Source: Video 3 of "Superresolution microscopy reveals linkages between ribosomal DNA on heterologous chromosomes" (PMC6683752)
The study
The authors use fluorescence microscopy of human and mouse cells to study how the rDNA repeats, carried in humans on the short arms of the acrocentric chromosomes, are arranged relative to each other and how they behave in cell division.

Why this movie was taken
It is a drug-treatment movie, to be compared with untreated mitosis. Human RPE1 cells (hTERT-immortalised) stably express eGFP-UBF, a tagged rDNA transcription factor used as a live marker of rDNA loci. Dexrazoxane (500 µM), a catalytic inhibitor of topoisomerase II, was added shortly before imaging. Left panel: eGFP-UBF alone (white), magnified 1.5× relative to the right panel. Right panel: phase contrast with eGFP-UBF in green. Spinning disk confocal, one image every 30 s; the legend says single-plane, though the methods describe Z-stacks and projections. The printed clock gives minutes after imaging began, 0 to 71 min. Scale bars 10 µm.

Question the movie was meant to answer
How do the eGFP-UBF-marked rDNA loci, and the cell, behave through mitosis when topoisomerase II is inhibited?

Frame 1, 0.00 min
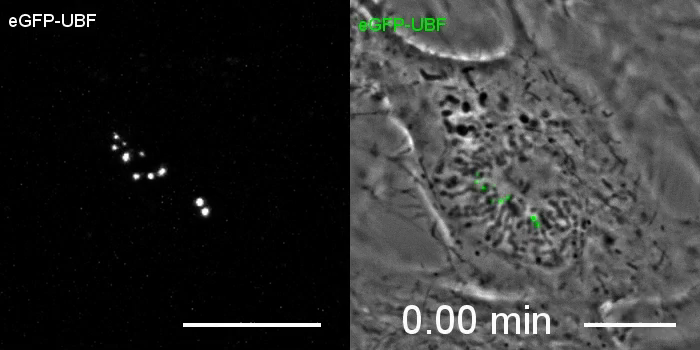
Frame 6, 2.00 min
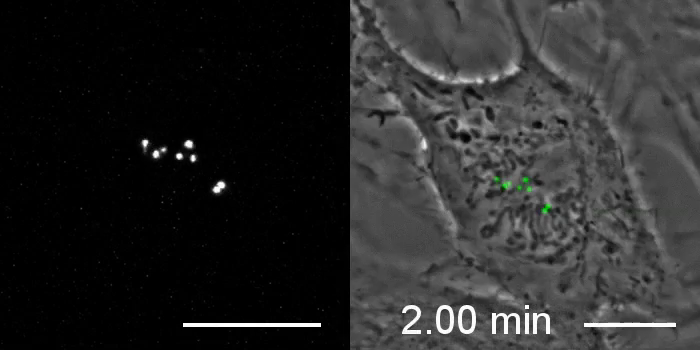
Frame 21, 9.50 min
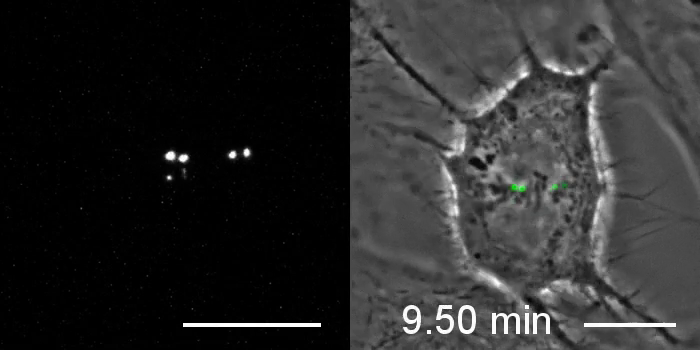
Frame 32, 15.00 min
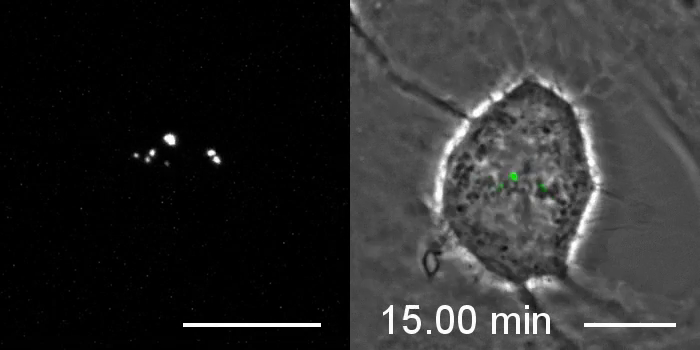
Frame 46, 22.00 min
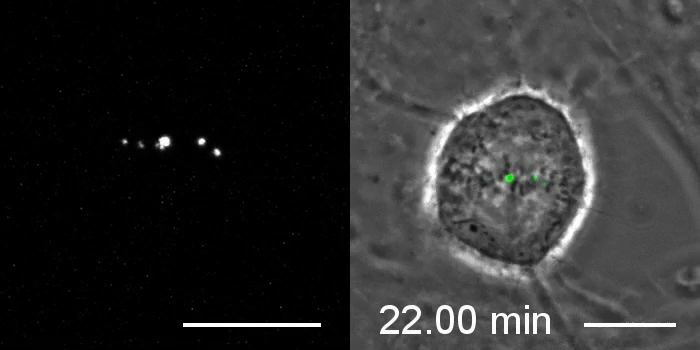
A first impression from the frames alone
One rDNA pair stays together from prometaphase through cytokinesis and enters a single daughter. The two foci are apart from the others in the first frame, stay within about 2 µm through metaphase, align along the spindle axis in anaphase, yet both end on the same side of the furrow. In anaphase they look like one of three columns of upper and lower members (dim/dim, bright/faint, side/side), which fits unseparated sisters. Their oblique metaphase angles and independent excursions fit two linked acrocentrics. The first reading is non-disjunction of an rDNA-bearing chromosome; the second is interchromosomal rDNA linkage that survives anaphase. The near-equal UBF total in the daughters would then be coincidental or come from a merged bright array.

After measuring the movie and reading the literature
Two rDNA spots enter one daughter together
In one dividing human cell with topoisomerase II blocked, two neighbouring ribosomal-gene spots stay close together and both end in the same daughter; they look more like two chromosomes than the two copies of one, but that was not settled.

Whether two or four sister rDNA arrays are in this pair cannot be settled here: no centromere, DNA label, FISH or vehicle control exists in the files. The claim is one event in one dexrazoxane-treated cell.

When topoisomerase II is blocked, sister DNA stays intertwined, and rDNA is hard to pull apart. The observation holds. Two foci can be followed from frame 1 until they merge at frame 80; before anaphase no other focus comes within 2.09 µm. They turn along the spindle in anaphase, yet the furrow closes above both, and their signal stays in the lower daughter to frame 142.

The first reader's preferred explanation was one chromosome's sisters failing to disjoin. I favour two chromosomes, at about 60% against 30%. RPE1 has nine rDNA chromosomes; in untreated early prometaphase the largest locus holds 15-17% of UBF, whereas this pair holds about 26-35%, each member having a whole locus's worth. In frames 13-48 the pair is often over 1 µm apart and oblique, unlike nearest-neighbour pairs in the untreated plate.

Several measurements go the other way. Just before anaphase, frames 49-58, the pair is 0.58 µm apart and nearly axial, like untreated pairs. The two are equally bright. Saturation compresses brightness, and untreated foci reach 20-21% singly later, 29% when coalesced, and about 32% for the brightest anaphase column. Focus counts do not decide.

The second reading, a physical linkage between chromosomes, is not shown. In 17 frames with the foci over 1.15 µm apart, UBF between them is at background. In the untreated movie bright loci also coalesce and remain neighbours. Two independent loci that fail to split would share a side half of the time.

The near-equal UBF in the daughters (ratio 1.04 at frame 86) is reached with a large array above and the pair, a dim focus and a chain below, so equal mass need not mean equal segregation of each locus.

Recurrence is weak: no tracked pair repeats in two other movies. The ICRF-193 cell has unsplit rDNA on one side at first but later UBF in both daughters; the untreated cell splits its foci. One cell per condition cannot show drug cause.

The paper shows this cell in Fig. S5B and reports failed rDNA segregation, but follows no single locus in what I read. ICRF-193 non-disjunction is published in chicken cells, and unequal delivery of UBF-loaded loci in HeLa. What remains new is one locus-pair history, a modest case of a known failure.

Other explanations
(1) One chromosome's two sisters, non-disjoined: about 30%. For: equal brightness, spacing and alignment in frames 49-58, axial alignment in anaphase, about 10 foci at start. Against: UBF share and wide oblique spacing (to 1.89 µm) in frames 13-48. (2) Two chromosomes tied by rDNA linkage, a sub-case of the best reading: about 15% overall. For: long proximity, coalescence at frame 80, known linkages in the paper. Against: in 17 frames with spacing above 1.15 µm, minimum UBF between the foci is at background (median 2.6 against 1.7); in Video 1 bright loci also coalesce and stay neighbours; two independent unsplit loci would share a side half of the time by chance. The anaphase signal between foci (32 against 8-14) is at 0.94 µm, where blur may explain it. (3) Projection or identity error: about 5%. (4) In any reading, centromeres and arms may have gone to both poles with only rDNA on one side: not testable, so "chromosome entered one daughter" is not shown.

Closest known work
PMC6683752 (opened in passages; nearest): same cell and drug; failure of rDNA segregation and complex linkages. New here: only the frame-by-frame fate of one pair in one cell. PMC4686863 (opened in passages): ICRF-193 in PICH-null chicken cells gives sister non-disjunction, with PICH and Topo IIα at rDNA; other cells, no locus fate. PMC2475583 (opened in passages): live UBF-GFP in untreated HeLa, unequal UBF-loaded NORs in daughters from NORs with UBF on one sister; same readout, other cause. PMC7229746 (opened in passages): RPE1 NOR content, one HSA22 without rDNA and one HSA15 with very little. PMC7276528 (abstract only): Topo IIα inhibition increases ultrafine bridges.

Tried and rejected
Counting foci to separate sisters from loci: Video 3 gave 7-11 by frame, inconclusive. UBF thread between well separated foci: none above background. Partner swap: not supported. Sister-pair geometry: against sisters in frames 13-48, for sisters in 49-58. Early control pair measurement was discarded, being affected by multiple peaks within saturated foci. First tracker and automatic furrow cut (most frames) discarded.

